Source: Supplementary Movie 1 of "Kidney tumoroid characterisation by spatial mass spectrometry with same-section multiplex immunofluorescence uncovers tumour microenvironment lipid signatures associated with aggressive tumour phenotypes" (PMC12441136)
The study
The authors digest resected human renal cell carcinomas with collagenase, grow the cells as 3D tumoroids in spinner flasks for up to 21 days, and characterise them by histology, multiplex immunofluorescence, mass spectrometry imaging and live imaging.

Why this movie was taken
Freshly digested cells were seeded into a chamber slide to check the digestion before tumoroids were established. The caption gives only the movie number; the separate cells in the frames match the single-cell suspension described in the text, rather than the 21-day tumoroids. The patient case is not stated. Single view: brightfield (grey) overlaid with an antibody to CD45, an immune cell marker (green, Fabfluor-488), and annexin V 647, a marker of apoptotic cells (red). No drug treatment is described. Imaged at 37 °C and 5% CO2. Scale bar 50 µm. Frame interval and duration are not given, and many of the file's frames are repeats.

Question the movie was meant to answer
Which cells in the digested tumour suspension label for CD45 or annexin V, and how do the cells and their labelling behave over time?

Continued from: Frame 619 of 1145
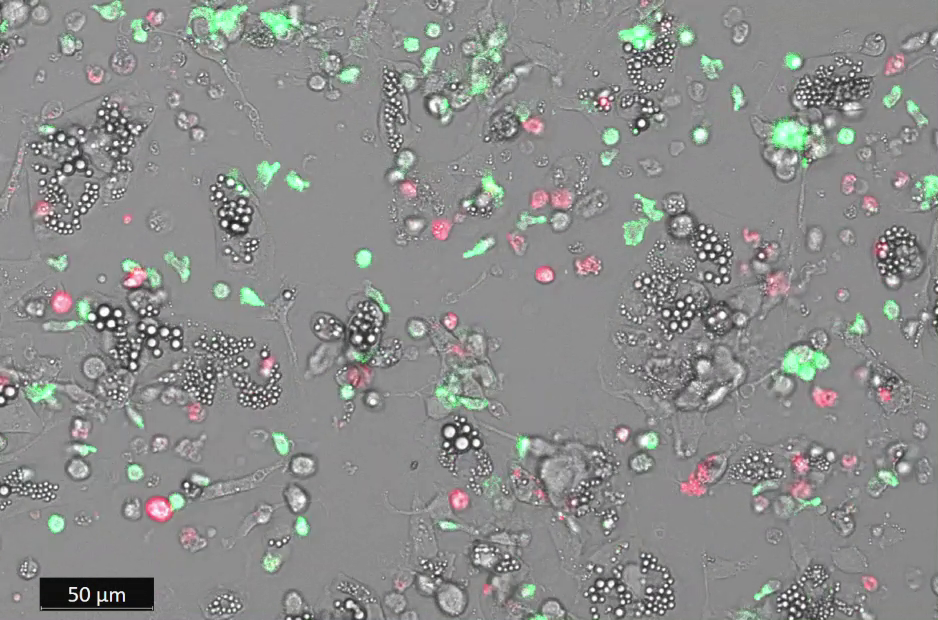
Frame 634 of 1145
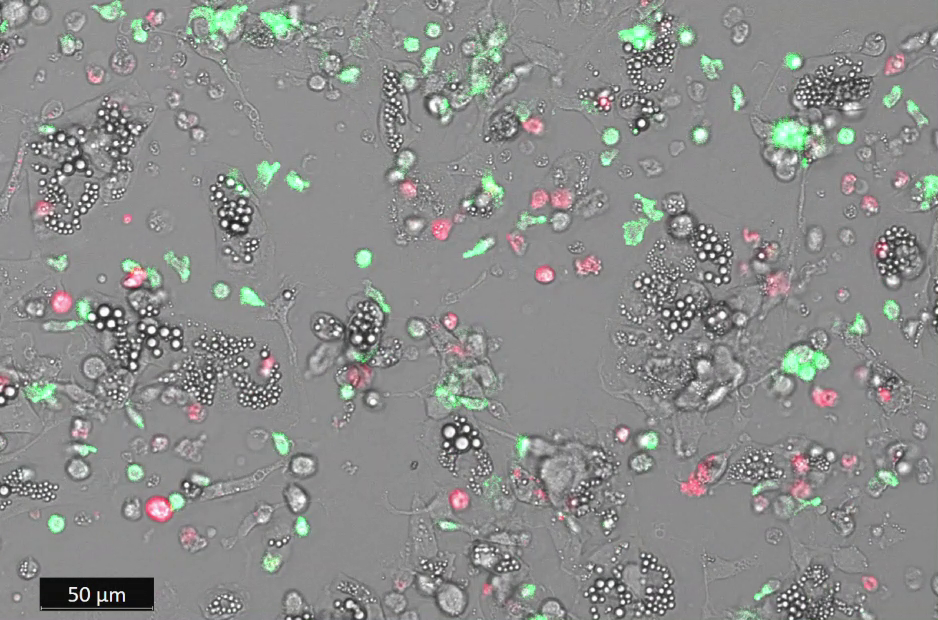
The cells show no measurable change here: every leukocyte, annexin V-labelled cell and droplet cluster keeps the same outline and place. Even the irregular and elongated CD45-labelled cells between the central annexin V-labelled cells hold their exact shape, although such cells have crawled and changed contacts throughout. A whole mixed population would not halt at once while keeping its protrusions extended, so this is almost certainly one recorded moment repeated in the file rather than arrested migration.

The interval therefore cannot tell us whether contacts are stable. The leukocyte touching the bright annexin V-labelled cell at the lower edge, and those beside the labelled cell at the base of the central droplet clump, should not be counted as lasting contacts on this evidence. Nor does the unchanged annexin V labelling show that death has paused.

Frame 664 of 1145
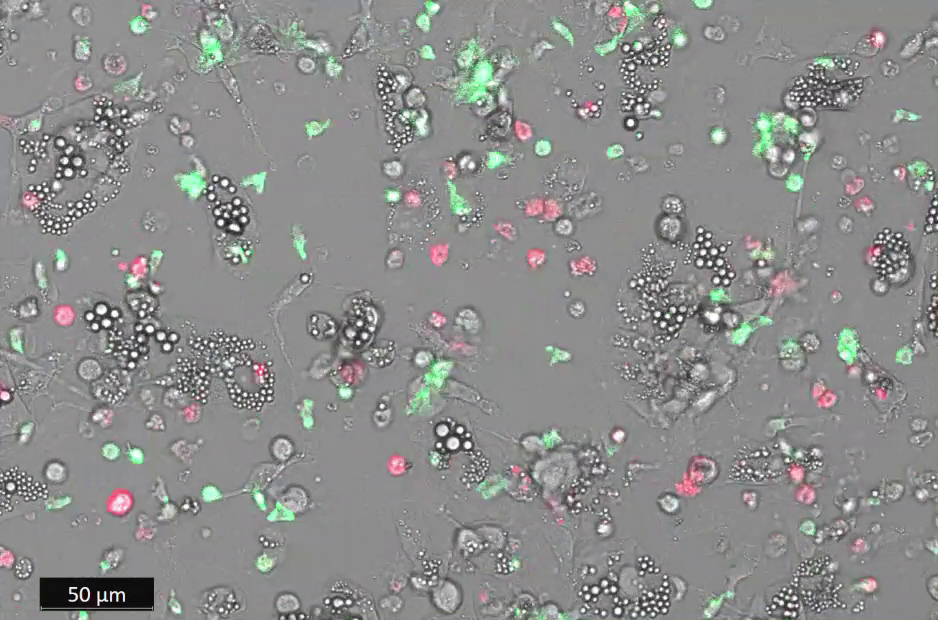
The leukocytes are redistributing again, and their close contacts with droplet-filled cells still bring no obvious death. At the small central droplet clump, an elongated CD45-labelled cell stretches along one flank, then leaves, while annexin V stays confined mainly to the cell at its base. The lobed CD45 mass beside the large right-hand clump disperses, and leukocytes later lie among that clump's droplets. The top mass condenses as the upper-right one loosens.

The bright annexin V-labelled cell at the lower edge swings about 30 µm upward, then back down and left, ending without CD45 contact. Another annexin V-labelled cell, below the centre, moves roughly 30 µm left and up with no visible leukocyte attached. Their differing paths argue against uniform flow; unlabelled cells or local currents could move loosely attached corpses.

Droplets in the left group close around their annexin V-labelled body again, so this enclosure is reversible and not evidence of completed engulfment. Nearby, a branched unlabelled cell becomes slender and polarised, probably for migration.

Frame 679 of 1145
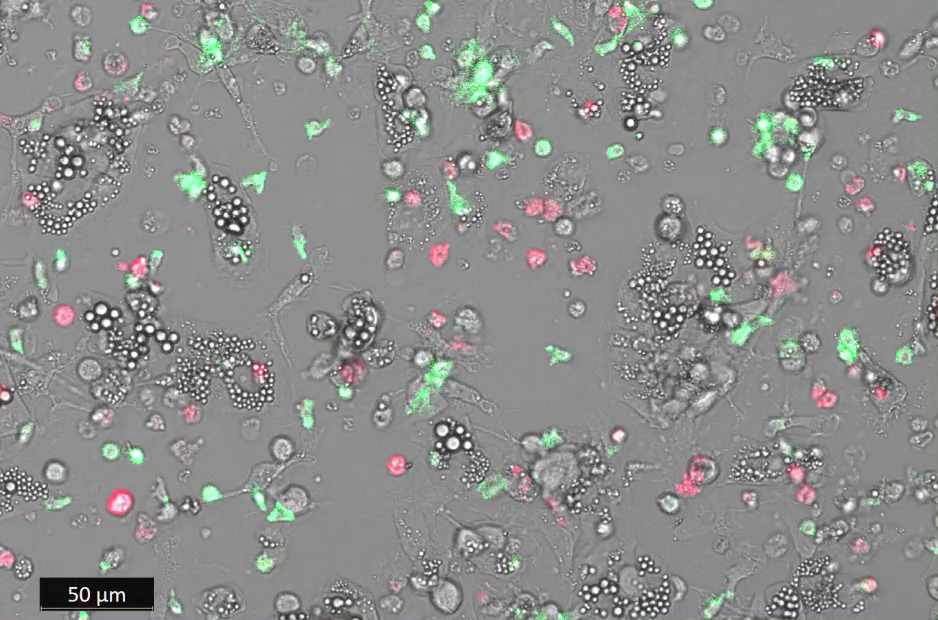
The cells do nothing measurable over this interval. Every leukocyte, annexin V-labelled cell and droplet cluster keeps its place and outline, including the angular CD45-labelled cells beside the large right-hand droplet clump, a cell type that has changed shape and contacts whenever the recording advanced. As before, this is almost certainly one recorded moment repeated, not a population that stopped moving. The thin processes of the unlabelled spread cells look crisper by the end, but that is image compression and not new protrusion.

The unchanged contacts therefore say nothing about how long leukocytes stay on droplet-filled or dying cells. Likewise, the droplets still ringing the annexin V-labelled body in the left group do not show stable enclosure, and the constant annexin V labelling does not show that death has stalled.

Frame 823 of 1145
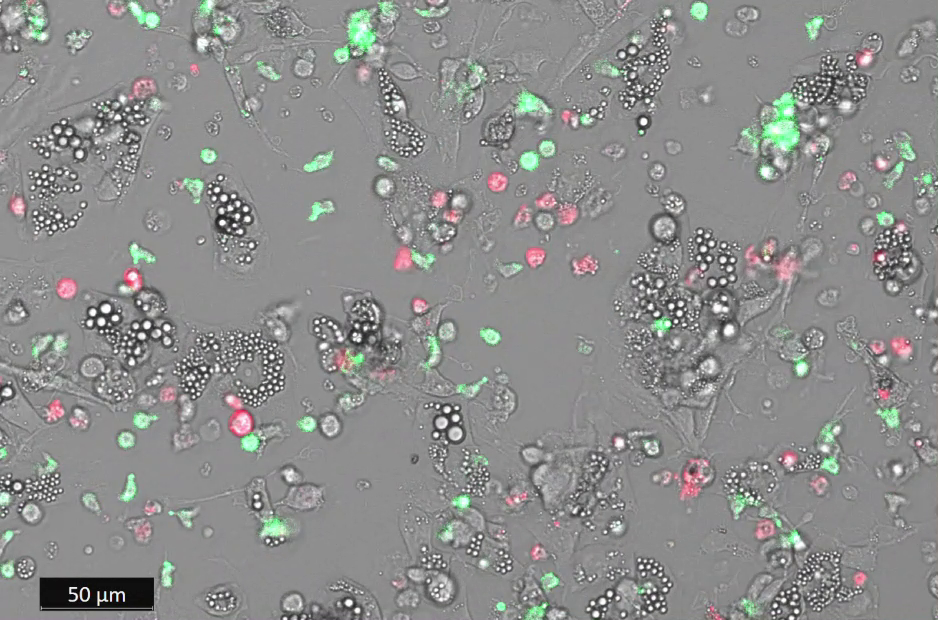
A living droplet-filled cell parts from the dying body it seemed to enclose. In the left group, the annexin V-labelled body stays within the droplet ring, moves to its lower edge, then lies outside, while the droplets keep curving around a pale round region, probably the nucleus. The body more likely lay over or under the cell, so I now doubt it was ever engulfed, though expulsion remains possible.

The bright annexin V-labelled cell travels about 60 µm right and up and ends against that body. CD45-labelled cells touch it whenever it is seen in transit, on changing sides, and it leaves the unlabelled spindle behind. That makes leukocytes credible carriers again, though drift could contribute.

New phosphatidylserine exposure or membrane rupture is visible in one cell: a round granular cell above the upper-left cluster, unlabelled at frame 573 and faint at the start here, roughly doubles its annexin V signal as it settles against the droplets. It holds no large droplets, and the droplet-filled cells themselves gain no obvious label.

At the left edge, a spread, moving, otherwise unlabelled cell carries annexin V-labelled specks and a compact CD45-labelled spot, as a cell that had taken up labelled debris would; fragments stuck to its surface remain possible. Elsewhere, processes fan out below the large right-hand clump, and the slender cell beside the central clump loses its process and reaches the left droplet group.

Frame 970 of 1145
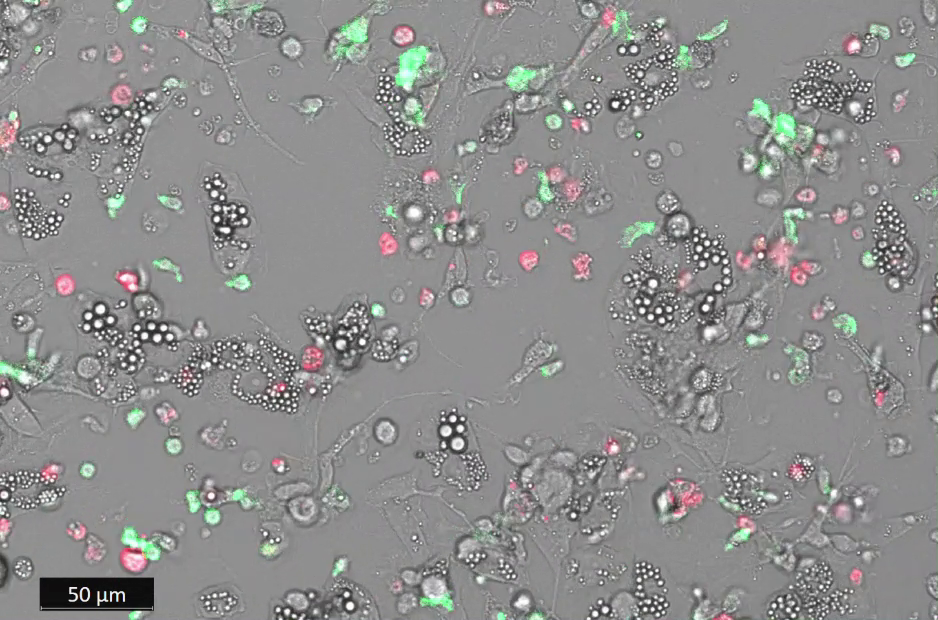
The droplet-filled cells now look like candidate scavengers. In the left group, the annexin V-labelled body that had slipped out returns to the ring's opening and then sits among the droplets, while a second, initially outside the group's left end, reaches the edge and is then surrounded. At far right, a compact annexin V-labelled body on a droplet-filled cell breaks into faint specks among the droplets and vanishes within a few recorded steps, with none seen leaving. Uptake and breakdown would look like this, but so would a focus change or an unrecorded exit. Injured kidney tubule cells elsewhere take up dying cells through KIM-1, a phosphatidylserine receptor also found in most renal carcinomas (PMC8178330); whether that happens here is a guess.

The bright annexin V-labelled cell leaves the left group, travels about 80 µm right and down, then roughly 100 µm left. CD45-labelled cells touch or overlap it at most positions, strengthening the case for leukocyte transport, but it persists uncleared.

The annexin V-labelled cell at the central clump's base becomes compact and shifts to its left side; the clump stays largely unlabelled. The spread cell at the left edge becomes packed with both labels, strengthening the case that it takes up debris, although a dying leukocyte would also carry both. CD45-labelled objects thin from about 50 to 40, through departure, antibody loss or fading.

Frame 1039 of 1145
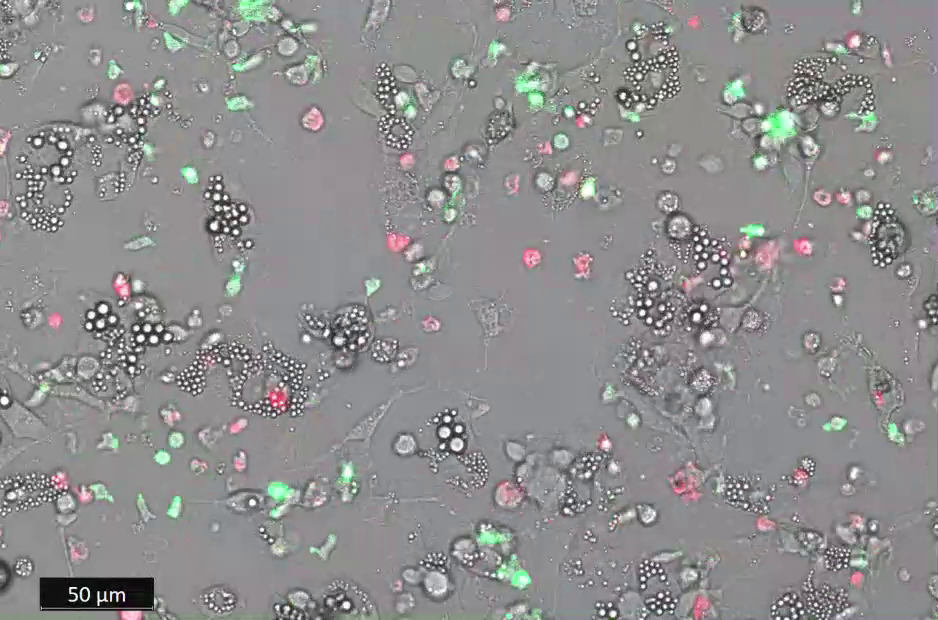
The left droplet-filled group exchanges one dying body for another. As the label inside its ring disappears, an elongated annexin V-labelled body of similar form lies about 20 µm outside and stays there, so the earlier body has probably slipped out uncleared. Meanwhile the annexin V-labelled cell from the base of the central clump moves roughly 30 µm down around the group's outer end, then turns inward and settles among its droplets. No CD45 label accompanies it, so a droplet-filled cell could be drawing it in, although drift followed by overlap would look similar. The central clump still shows no obvious annexin V.

Leukocyte transport of the bright annexin V-labelled cell at the lower edge remains plausible: it moves about 30 µm right and most of the way back with CD45 contact, then is lost from view.

The upper-right leukocyte mass disperses, then re-forms densely. Upper-left droplets rearrange into a broad ring, consistent with cytoskeletal remodelling. The elongated label near the top disappears, so it may have been debris or a cell leaving view.

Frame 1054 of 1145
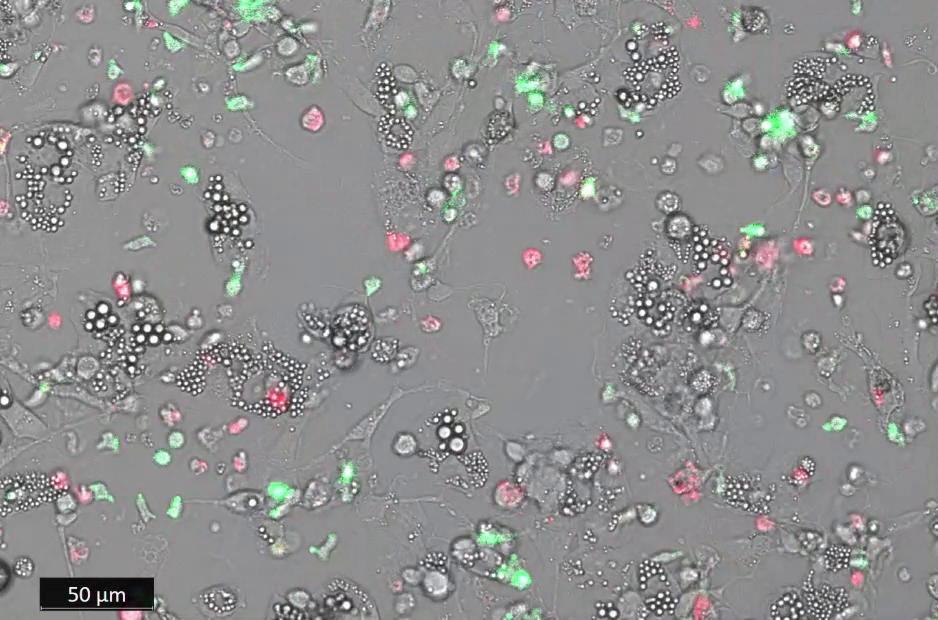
The cells show no measurable change here: every leukocyte, annexin V-labelled cell and droplet cluster keeps its place and outline. Even the dense CD45 mass at upper right, which has repeatedly dispersed and re-formed, keeps the same lobes and neighbours. As in the earlier still stretches, this is almost certainly one recorded moment repeated, not a population that stopped moving.

The interval therefore cannot test whether droplet-filled cells are scavenging. The annexin V-labelled body still lies among the droplets of the left group, but that shows neither stable uptake nor failed digestion, and the constant labelling does not mean death has paused.

The unlabelled cells' thin processes look clearer only because compression eases, including a long strand running from beside a CD45-labelled cell at upper left. It could be a fibroblast or tumour-cell process, or a trailing fibre from the leukocyte, but it is not new growth.

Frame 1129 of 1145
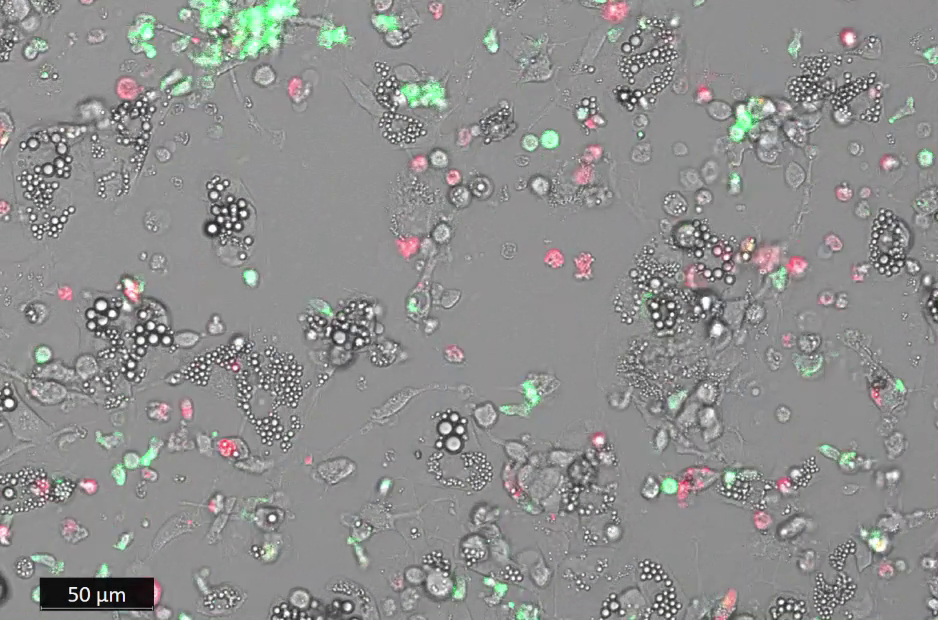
The droplet-filled cells still have not completed any visible clearance. In the left group, the annexin V-labelled body lies among the droplets at first, then edges left and down, ending roughly 30 µm away, outside the ring with a few small droplets on or in it. A largely unlabelled granular cell meets it at the ring's edge and stays against it as it leaves, so that cell could be pulling it. The droplets it leaves draw into a curved band around a pale, nucleus-like region, without new annexin V. I now rate engulfment there as less likely than a corpse adhering over or under a living cell, though expulsion would look similar.

The leukocyte mass at upper left grows again into a large, dense aggregate cut off by the edge of view, then loosens into lobes and elongated cells. Cells probably joined from outside the view as well as from nearby. The upper-right mass disperses and re-forms smaller.

CD45-labelled cells also probe the large right-hand clump and the central one, ending among the former's droplets. Annexin V at the right-hand clump stays mainly where it was, so these contacts bring no obvious death.

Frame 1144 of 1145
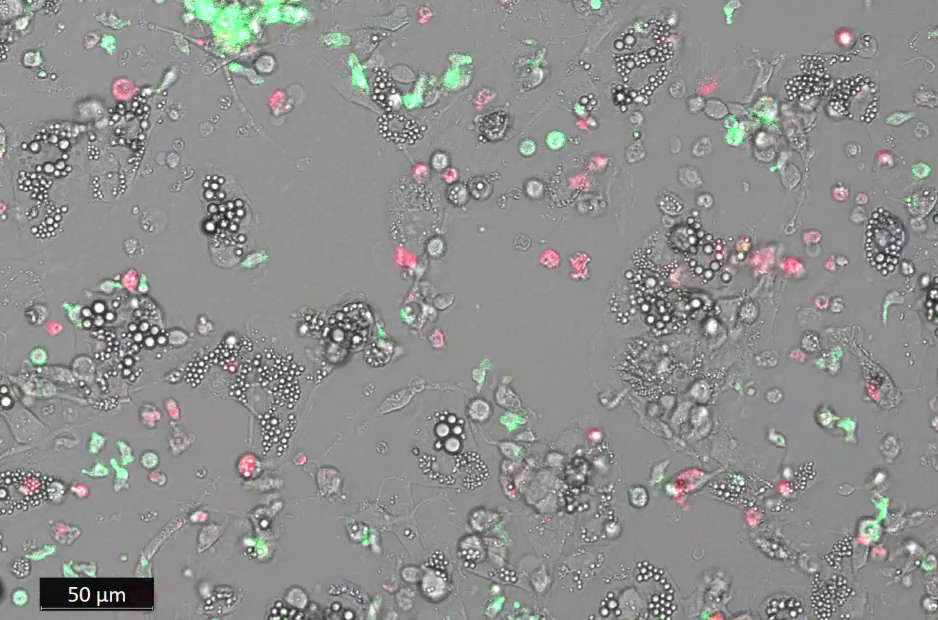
The leukocytes regroup in a single recorded step after a held moment, while the droplet-filled cells mostly keep their places. The compact CD45-labelled group beside the upper droplet spindle separates into elongated cells along its flanks, again favouring an aggregate of motile leukocytes over one large macrophage. The upper-left mass becomes more compact, the compact leukocyte below the left droplet cluster elongates, and CD45 label switches flanks on the central clump.

Contacts with dying cells also turn over. At lower right, the round CD45-labelled cell beside the strongly annexin V-labelled cell is gone, but the dying cell remains. The body that left the left group's ring shifts about 10 µm right and down with no CD45 contact, so leukocytes need not move it. A smaller annexin V-labelled body stays among that group's droplets, its uptake still unproven.

Unlabelled cells remodel too, with the slender process below the central annexin V-labelled cell shortening. The droplet-filled cells still mostly lack annexin V, so contact with leukocytes has caused no visible wave of death.

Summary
The digested tumour behaves as a living mixture rather than debris. The file holds about 78 recorded moments, most repeated over some 15 frames, and no interval is given, so times are frame numbers. From frame 1, lipid-droplet-filled cells, probably tumour cells, lie among CD45-labelled leukocytes, unlabelled spread cells and scattered annexin V-labelled cells. Leukocytes crawl, visit clumps and dying cells, and repeatedly form and dissolve aggregates: dense at the top by 421 and the upper left by 484, thinned by 619, dense at the upper left again by 1129. Their labelled number falls from roughly 50–65 over the first half to about 26 at 1144. Annexin V-labelled objects rise from about 26 to 44 by 421, then level off. Some arrive from outside, and one round cell without large droplets becomes labelled in view (573–823). Droplet-filled cells mostly hold position but rearrange their droplets, as in the left group (1, 289). Dying bodies move tens of micrometres, with leukocytes, spreading cells and drift all possible carriers. Bodies become ringed by droplets (289, 559) and often slip out again (823, 1129), so engulfment there is unproven. No wave of death crosses the droplet-filled cells. Held stretches (619–634, 664–679, 1039–1054) are repeated frames.

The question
The movie answers this partly. Frame 1 shows CD45 on round and irregular cells, probably lymphocytes and perhaps macrophages, and annexin V on scattered, mostly small cells; most droplet-filled and spread cells lack both. Frames 289, 559, 823 and 1144 show CD45-labelled cells changing shape, partners and aggregation, while many annexin V-labelled cells stay nearly in place. Most overlap of the labels (289) proved to be reversible contact when followed. The movie does not identify tumour cells or leukocyte subtypes, and without a membrane-impermeant dye annexin V cannot separate apoptosis from membrane rupture. Falling CD45 could mean leukocytes leaving, antibody loss or fading. Unknown timing, cells entering and leaving, and a single view prevent death rates.

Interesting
1. Leukocytes cluster reversibly (421, 559, 619, 1144). This could be adhesion through LFA-1 and ICAM-1, which clusters T cells in mouse tumours (PMC6143661), a response to local cues, or an effect of the CD45 antibody cross-linking cells. The clustering is clear, its cause unknown. Test: label-free imaging, Fab fragments, LFA-1 blockade and T-cell and macrophage markers.

2. Cells other than obvious leukocytes may take up corpses. At far right, a labelled body on a droplet-filled cell breaks into specks and fades between 823 and 859. At the left edge, a spread, moving cell carries annexin V-labelled specks and a CD45-labelled spot (739), and later fills with both labels (949). Uptake, surface debris, focus change or a dying leukocyte at the edge could explain these; confidence is moderate to low. Test: confocal stacks, a pH-sensitive corpse dye and blockade of KIM-1, a phosphatidylserine receptor found in most renal carcinomas (PMC8178330).

3. Most corpses persist despite repeated leukocyte contact. Clearance may be weak, or annexin V may mask phosphatidylserine, since it is known to impair uptake of dying cells by macrophages (PMC5522091). Persistence is fairly certain, its cause a guess. Test: replace annexin V with a caspase reporter and add known macrophages.

